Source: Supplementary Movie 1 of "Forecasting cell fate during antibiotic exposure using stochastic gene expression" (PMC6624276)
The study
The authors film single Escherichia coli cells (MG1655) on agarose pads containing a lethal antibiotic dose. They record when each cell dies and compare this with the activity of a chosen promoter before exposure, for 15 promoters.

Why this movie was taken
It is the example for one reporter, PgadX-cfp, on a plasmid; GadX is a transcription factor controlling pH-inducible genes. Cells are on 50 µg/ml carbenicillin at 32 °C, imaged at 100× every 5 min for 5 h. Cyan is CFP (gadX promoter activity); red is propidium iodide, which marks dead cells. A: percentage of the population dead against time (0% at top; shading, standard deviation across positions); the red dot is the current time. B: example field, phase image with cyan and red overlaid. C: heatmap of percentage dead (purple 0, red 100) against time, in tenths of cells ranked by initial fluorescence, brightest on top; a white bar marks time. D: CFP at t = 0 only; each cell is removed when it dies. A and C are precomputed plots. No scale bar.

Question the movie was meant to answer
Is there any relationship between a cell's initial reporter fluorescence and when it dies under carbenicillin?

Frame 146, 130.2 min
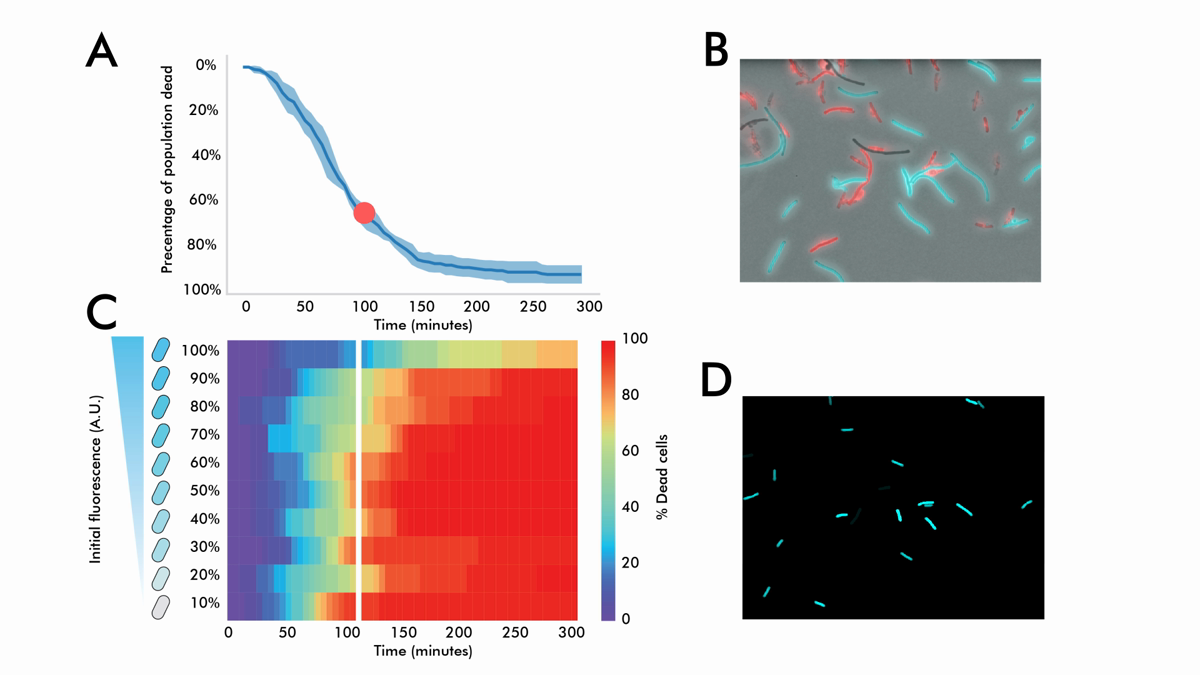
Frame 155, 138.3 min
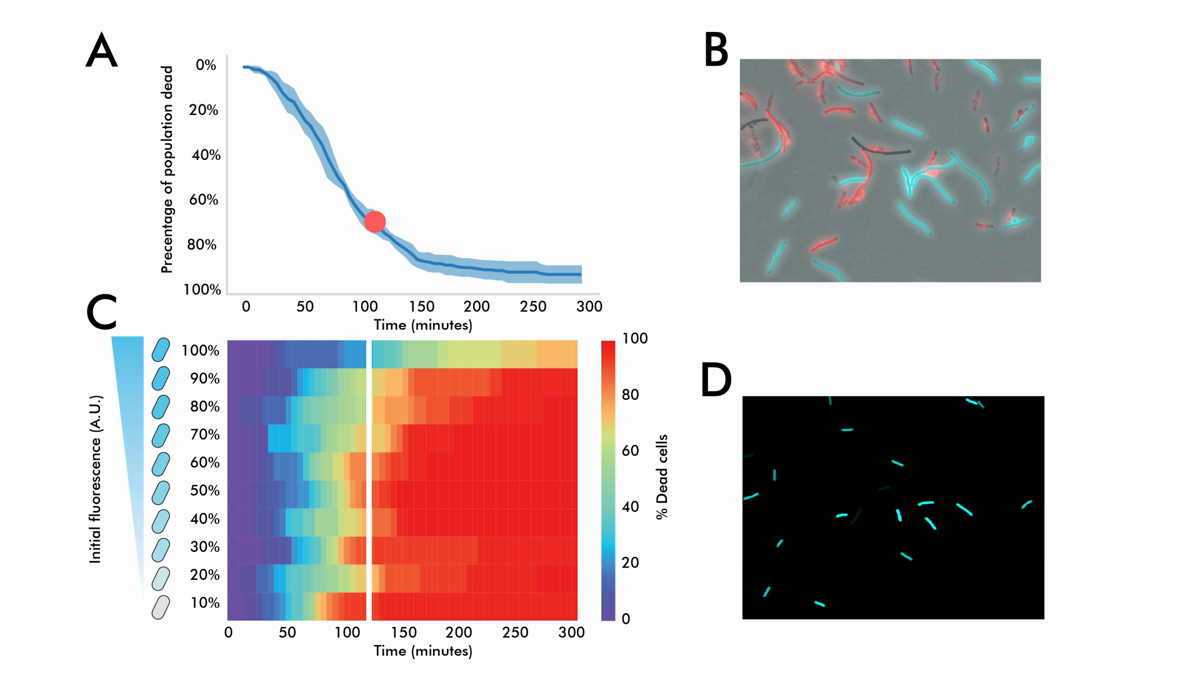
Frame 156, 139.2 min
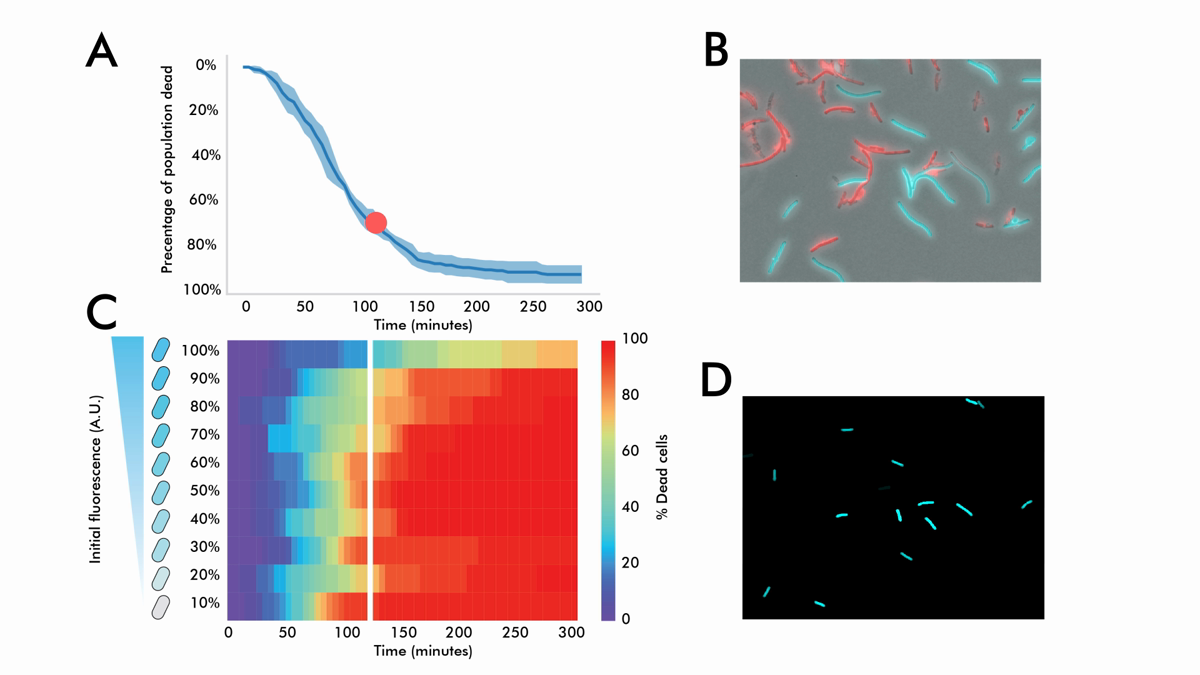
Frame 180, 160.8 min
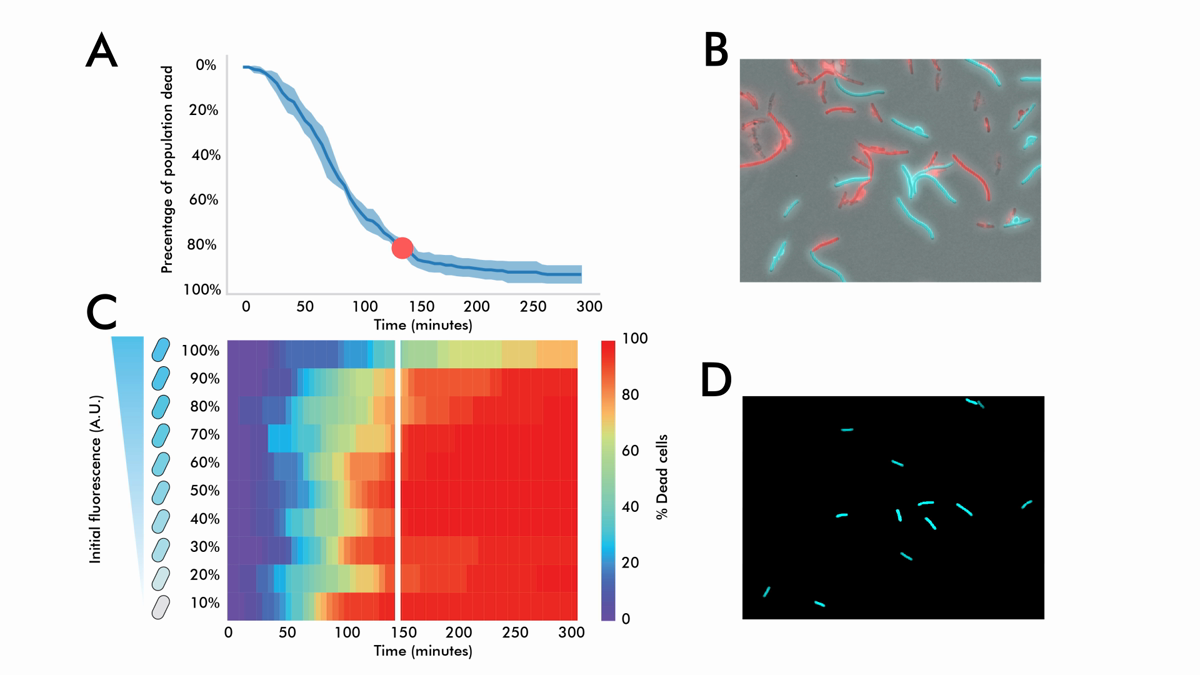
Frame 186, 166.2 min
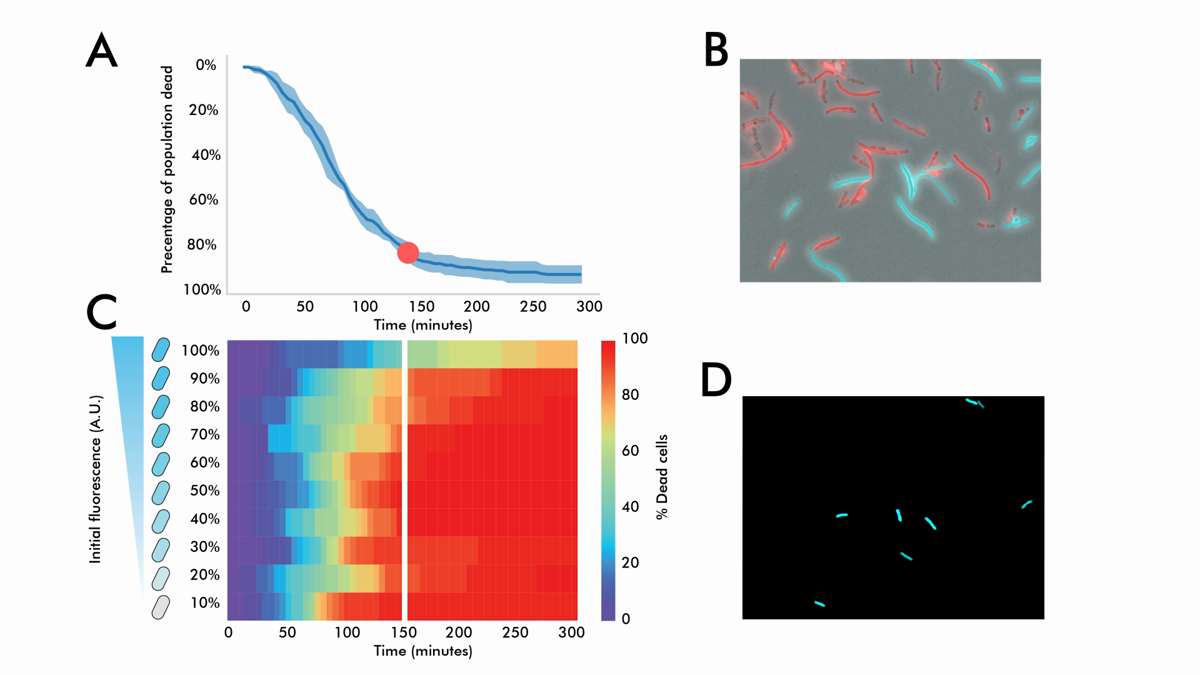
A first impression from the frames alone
Some filaments lose cytoplasmic CFP one image or more before propidium iodide rises, although the dye is far smaller than CFP. Seen: three filaments lose most of their CFP while propidium iodide is still absent or faint. The upper-edge cell shows as a dark, intact rod with neither signal at 162.6 min and is dye-filled at 166.2. Established: propidium iodide (under 1 kDa) should pass any hole that lets out a roughly 27 kDa protein. The order is therefore odd for a simple open breach. Inference: the breach may be brief and reseal, the dye may be locally scarce or slow to reach compact nucleoids, or CFP may be lost another way, such as quenching by cytoplasmic acidification or proteolysis. If so, the dye-based time of death lags the real event by at least one 5 min step, and by a cell-dependent amount.

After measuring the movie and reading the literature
Fading cells usually already contain the death dye
Of three bacteria said to lose their cyan protein before the red death dye entered, two show red signal rising while cyan remains (cyan plus red looks grey), and only one is really caught protein-empty and mostly undyed; slow dye filling would explain it, but that cause is untested.

The decisive tests, raw channels and imaging faster than 5 min, could not be run; what follows rests on a compressed overlay of one field.

A carbenicillin-killed bacterium should lose its soluble cyan protein and take up propidium iodide (PI), which glows on DNA. The first reader saw three filaments fade before reddening and asked how a small dye could lag a large protein.

The claimed order holds in 1 of the 3. Panel B holds one image per 5 min, placing the events at about 120, 145 and 150-160 min. In an overlay, cyan plus red looks grey. At 120 min the right-hand curved cell keeps about 92% of its cyan and has about 29% of its final red; its upper quarter (R 132) is redder than clear background (117), which needs dye. Its lower parts are not decisive in the movie alone, but Figure 1a appears to show this cell pale red and phase-dark at 120 min. The arching cell trades cyan (0.79/0.48/0.23) for red (0.13/0.49/0.92) over about 15 min; a slight cyan lead in its far half is not excluded.

The upper-edge cell is real. At 145 min cyan is gone, the left half is dark without dye, and red is clear at one place two thirds to three quarters along; 5 min later most of the rod is red. Of 31 cyan-loss events it alone has little dye at the first cyan-free image; 29 are dyed, one of them possibly by overlap. Changing thresholds gave 26-40 events and always found this cell; one loose setting added a dim cell that became a pale ghost.

Why it happens is inferred. Free protein may drain quickly, while dye is captured by DNA as it advances: about 9,000 molecules per cubic micrometre against some 900,000 sites per genome (estimate). PI filling on a minutes scale is published for cavitated E. coli (PMC12663178). Resealing, quenching just before rupture and channel order remain possible for this one cell.

The practical concern is small. The authors also used phase contrast and shape to call death, and Supplementary Fig. 12 shows a ciprofloxacin cell damaged one image before dye. Figs. 2 and 3 hold no cell images.

The nearest opened paper is PMC5509375: under LL-37, periplasmic GFP is lost minutes before Sytox enters. What is left as new is a single cytoplasmic case under a beta-lactam, with no replicate.

Verdict: right for one cell of three; otherwise largely colour mixing, and the remainder is probably ordinary dye kinetics.

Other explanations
(a) Transient hole that reseals. For: upper-edge cell dark and CFP-free at 145 min, median PI zero. Against: dye already inside locally and most of the rod filled 5 min later; leak, reseal and second breach is not excluded. About 12% for that cell.
(b) CFP quenched by acidification or degraded without a breach. For: a dark CFP-free rod. Against: dye present in one part in the same image; quenching just before rupture is not excluded. About 8%.
(c) PI scarce in the pad. Against: 10 ug/ml, and most events are dyed within one image. As sole cause about 5%.
(d) Channel acquisition order or breach timed between channels. Order not stated in the passages read; could contribute to the one cell, but not to changes graded over two or three images in the other two. About 5%.
(e) Colour mixing and display scaling. Accounts for the upper quarter of the right cell (R above clear background) and the arching cell at 155 min (R 134-176 everywhere). Illumination drift is not enough: neighbouring survivors hold G within about 15 levels, R within about 25.

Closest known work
Nearest: PMC5509375 (opened): in E. coli under LL-37, periplasmic GFP is lost over 2-3 min and Sytox Green enters within about 5 min after. Same: protein lost before a DNA dye. Differs: periplasmic protein, so two membranes in sequence; peptide, not beta-lactam.
PMC12663178 (opened): PI uptake after cavitation, first-order on a minutes scale. Same: slow PI filling. Differs: no protein loss, no antibiotic; the authors attribute the decay to pore closure, not DNA capture.
PMC8055701 (opened): antibiotic membrane damage and SYTOX Blue timing differing between drugs. Differs: no CFP-versus-PI order.
PMC8372035 (opened): beta-lactam lysis mechanics; passages read have no protein-versus-dye order.
PMC13628624 (opened): single-cell PI onset and final staining on agarose pads with finite transitions; photodynamic, no cytoplasmic protein.
PMC5007472 and PMC10896071, opened: live PI staining; passages read give no such order.
Left as new: one beta-lactam-treated filament with cytoplasmic CFP gone while PI is still local.

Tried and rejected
Repeated or blended frames: rejected. Illumination or focus drift as the cause of fading: rejected, neighbours nearly constant. Lost phase contrast alone as the cause of grey: rejected for the upper quarter of the right cell and the arching cell at 155 min; not excluded for the lower right cell from the movie alone. Survey result as a threshold artefact: rejected, six settings and a pixel test both single out the upper-edge cell; the one extra dim event at the looser setting is a pale ghost. Raw data in the authors' GitLab could not be reached. Searches for cytoplasmic protein loss before PI found no direct match.

